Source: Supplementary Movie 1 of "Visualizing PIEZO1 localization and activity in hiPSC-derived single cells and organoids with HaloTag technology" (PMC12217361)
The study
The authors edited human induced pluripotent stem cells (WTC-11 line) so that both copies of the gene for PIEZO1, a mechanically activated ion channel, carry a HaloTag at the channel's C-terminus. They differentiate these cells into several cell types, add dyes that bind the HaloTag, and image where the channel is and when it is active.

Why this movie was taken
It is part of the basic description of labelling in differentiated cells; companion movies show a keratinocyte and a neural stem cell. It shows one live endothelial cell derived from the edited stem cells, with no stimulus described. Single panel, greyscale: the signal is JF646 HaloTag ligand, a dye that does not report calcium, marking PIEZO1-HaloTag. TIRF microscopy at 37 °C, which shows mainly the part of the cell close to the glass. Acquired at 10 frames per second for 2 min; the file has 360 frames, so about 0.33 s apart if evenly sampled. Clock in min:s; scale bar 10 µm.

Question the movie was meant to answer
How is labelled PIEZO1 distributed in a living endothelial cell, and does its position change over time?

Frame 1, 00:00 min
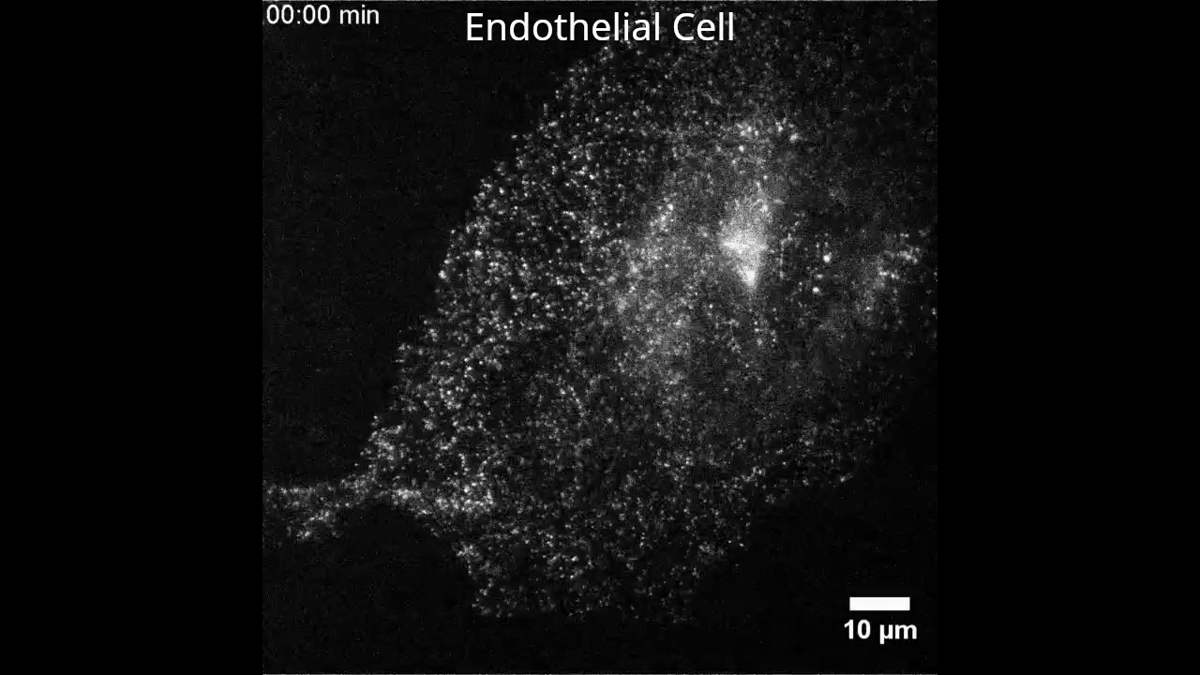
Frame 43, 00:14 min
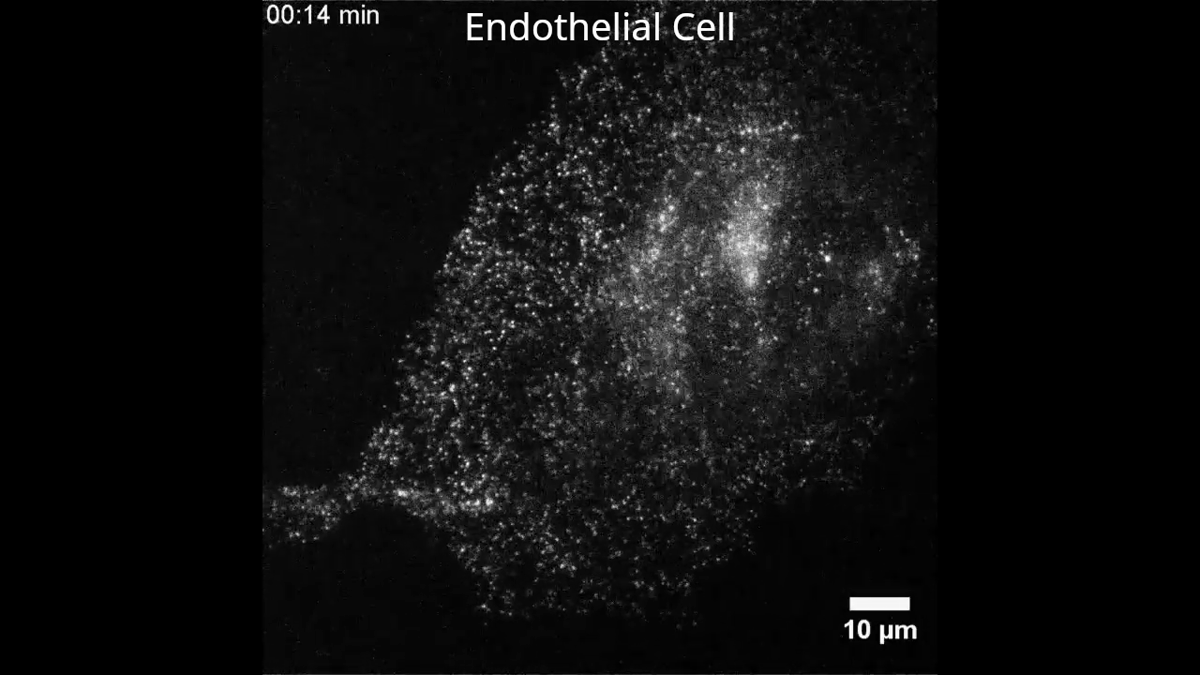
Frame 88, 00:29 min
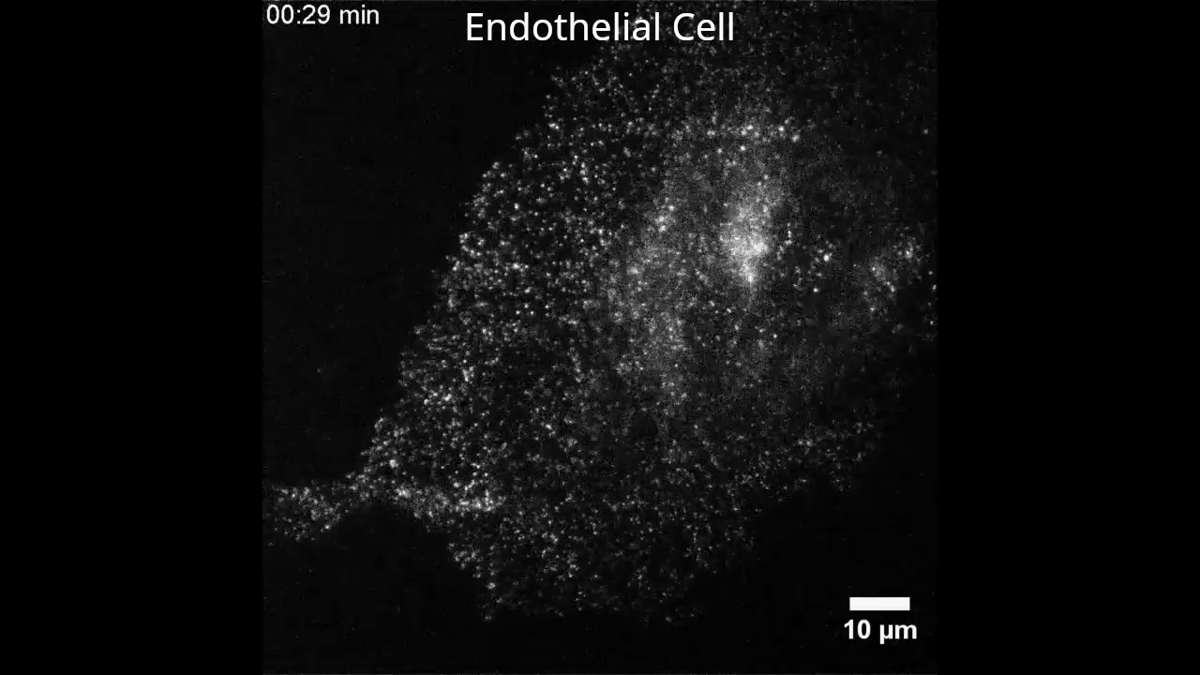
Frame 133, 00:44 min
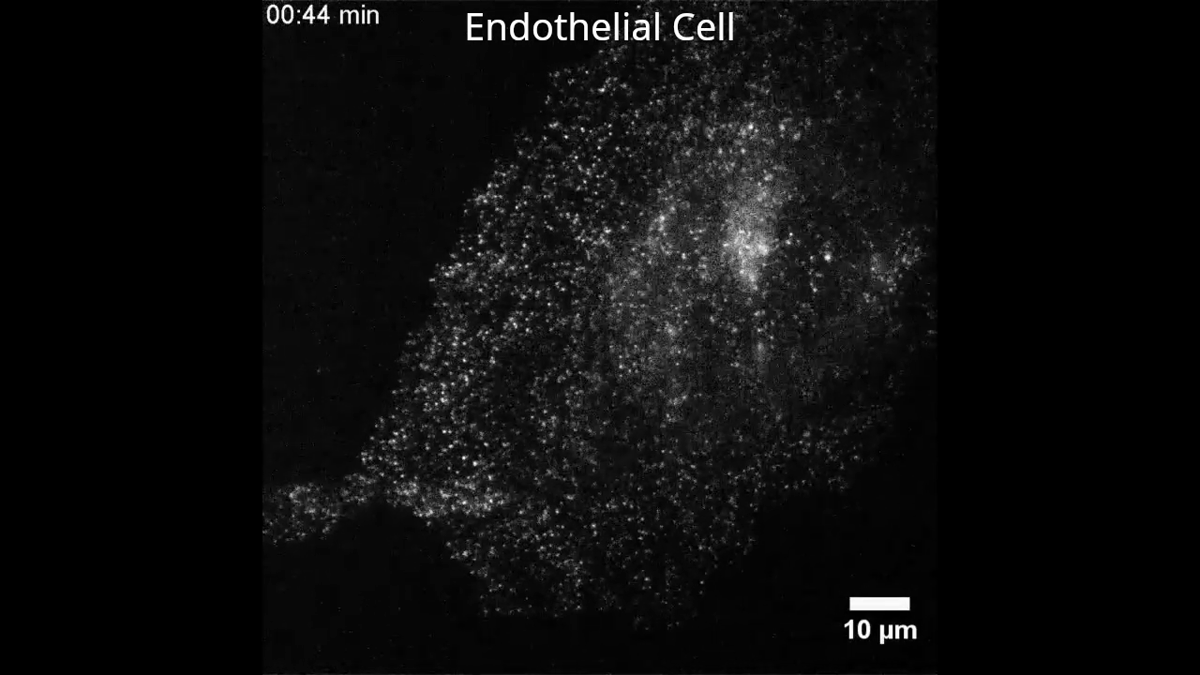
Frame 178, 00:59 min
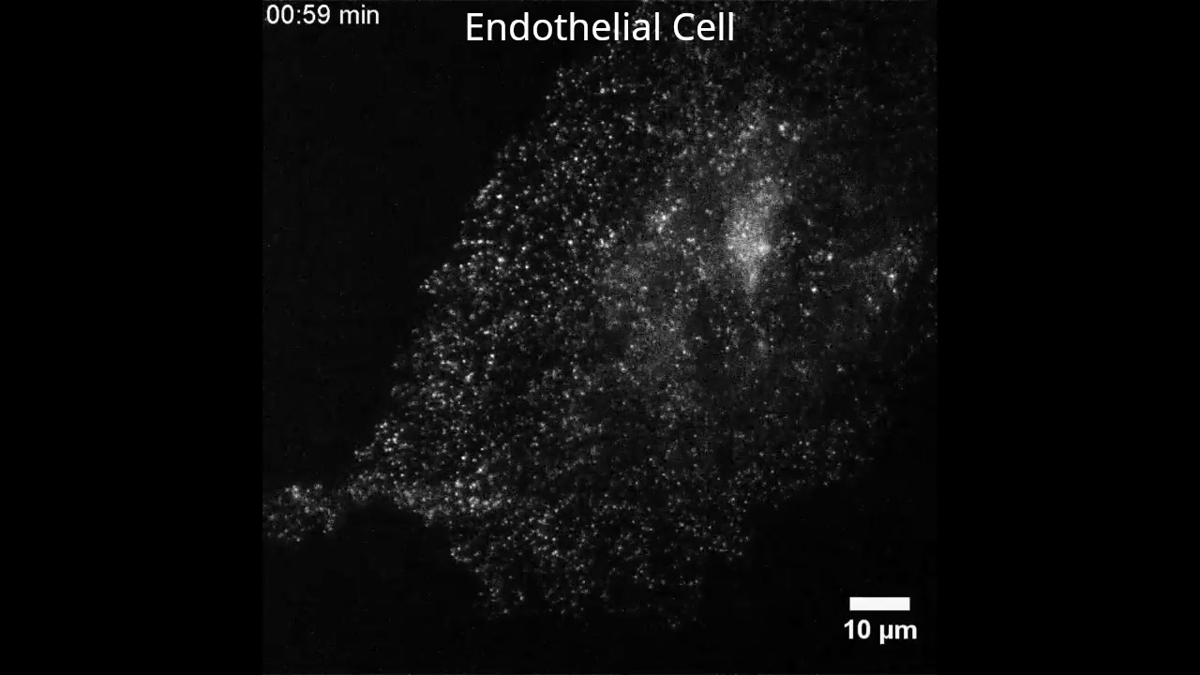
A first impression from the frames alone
A fixed PIEZO1 site keeps its place for two minutes while its puncta change. Seen: an oblique streak of puncta is present at the start. It keeps its place and rough orientation, alternates between a row and a tight cluster, and ends as one main spot with fainter companions, while its surroundings dim strongly. Known: PIEZO1 has been linked to matrix adhesions in other cells, and adhesions or actin can corral membrane proteins. Inference: the site persists while its occupants turn over, as at an adhesion, a membrane fold or a vesicle docking zone. A rigid channel cluster would not reshuffle and should fade with the dye.

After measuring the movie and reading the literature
Anchored PIEZO1 spots hold their arrangement for two minutes
A small streak of bright channel spots stays put for two minutes because three of its spots stay anchored and keep their places relative to each other, while only weaker neighbours come and go; there is no sign that a fixed site swaps its main occupants.

The test that would settle this, bleaching only this site and watching recovery, cannot be run on a movie, and no adhesion, actin, membrane or vesicle marker was imaged. Turnover and the nature of the anchor are therefore untested. What can be tested is whether the spots themselves stay or are replaced.

PIEZO1 in this cell appears as over a thousand puncta, most wandering, some fixed. The streak the first reader chose is real and lasts from first frame to last. Three of its spots are detected in 72 of 72 time slices, in unbroken tracks. They travel 0.3-0.8 um in two minutes, similar to long-lived neighbours, and their mutual distances and angles barely change. A kymograph along the streak shows the same continuous bands. The apparent switch between row and cluster comes from weaker companions: two last 80-95 s, one appears later, others are brief. The periphery changes; the core does not visibly reshuffle.

Static puncta are common. Over a hundred in this cell hold still for at least 100 s, against none when slices are randomly displaced; the keratinocyte and neural stem cell movies also have them. Their grouping is not distinguishable from chance, though it leans that way at the widest radius tested (p = 0.07). New short tracks do not start here unusually often. The site loses half its light, like a typical patch of cell; it ends with the strongest contrast of 635 patches because the haze around it fades further.

Against this reading stands the main spot, B, which retains 95% of its integrated signal where the median static punctum retains 68%. But 23 of 84 do as well, and its two companions retain 59% and 52%, as bleaching predicts. Fresh channels arriving would explain B. So would membrane depth, early pixel clipping, merging, or autofluorescence: the knockout endothelial panel in Supplementary Fig. 3B has a few bright grouped spots.

The source paper shows what looks like this same cell as a still in that figure. It sorts puncta in endothelial cells into mobile and immobile classes, on and off the ER, over seconds. Ly et al. describe groups of low-mobility PIEZO1 puncta resembling focal adhesions in fibroblasts. What is left here is a longer dwell for three puncta.

Verdict: persistence confirmed, core reshuffling not, and turnover at a fixed site unsupported. This is an example of the known immobile class.

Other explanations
1. Persistent site with molecular turnover (first reader), about 10%. For: B retains 0.95 where the median static punctum retains 0.68; companions change. Against: core spots never vanish or swap; A (0.59) and E (0.52) dim as expected for bleaching dye; 23 of 84 static puncta retain as much as B; birth rate not raised. B's stability may also be depth in the evanescent field, early clipping, merging with a neighbour (it moved 2-3 px around frame 80), or autofluorescence.
2. Autofluorescent or nonspecific spots, about 10%, mainly for B. For: Supplementary Fig. 3B shows a few bright grouped spots in the knockout endothelial panel; B hardly fades. Against: knockout cells have 0.004 v 0.5 tracked puncta per um2; A and E fade.
3. Video or display artefact, about 3%. Against: no duplicate frames; sub-pixel motion shared with neighbours. Clipping affects A and B early.
Identity of the anchor (may overlap the best reading): focal adhesion 15-20% - oblique streak like the groups of Ly et al., but interior and without marker; static endosome or ER contact about 20% - beside the perinuclear haze, but the source finds immobile puncta on and off the ER. Otherwise unknown.

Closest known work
PMC12820997 (Ly et al., opened by passages), nearest: tracks endogenous PIEZO1-tdTomato in mouse fibroblasts; mobile and immobile classes, with low-mobility puncta aggregated 'in structures reminiscent of focal adhesions' (Fig. 1A, Video S1). Same: local groups of static PIEZO1 puncta in TIRF. Left as different here: human endothelial cell, HaloTag dye, dwell of at least two minutes for 3 puncta; this extends duration only.
PMC12217361 (source, opened): immobile class in the same cells, shorter windows.
PMC7930019 (opened by passages): PIEZO1-GFP plaques beside or overlapping paxillin in elongating HEK cells, not in resting cells on glass.
PMC9750178 (abstract only): confined diffusion and hopping of PIEZO1 in red cells.
PMC13596338 (preprint, opened by passages): model of finite PIEZO1 clusters whose diffusion slows with size. PMC9645726 (recruitment to focal adhesions) could not be opened.

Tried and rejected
Time-shuffled linking as a null: rejected, static sites survive shuffling; replaced by random spatial shifts. Pattern correlation first v last: site 0.64, in the top 3.6% of overlapping windows, others reach 0.86. Seeds C, D and F in a check dropped (F jumped onto B; C and D wandered late); linked tracks in a check used instead. Grouping of static puncta: tested at three radii, not significant, weak lean at the largest. Raised arrival rate: not seen. B's rising local contrast (+25%) first looked like accumulation; its integrated intensity falls 5-6%. The earlier count of 16 of 88 brightening puncta was of local contrast and is replaced by integrated counts.

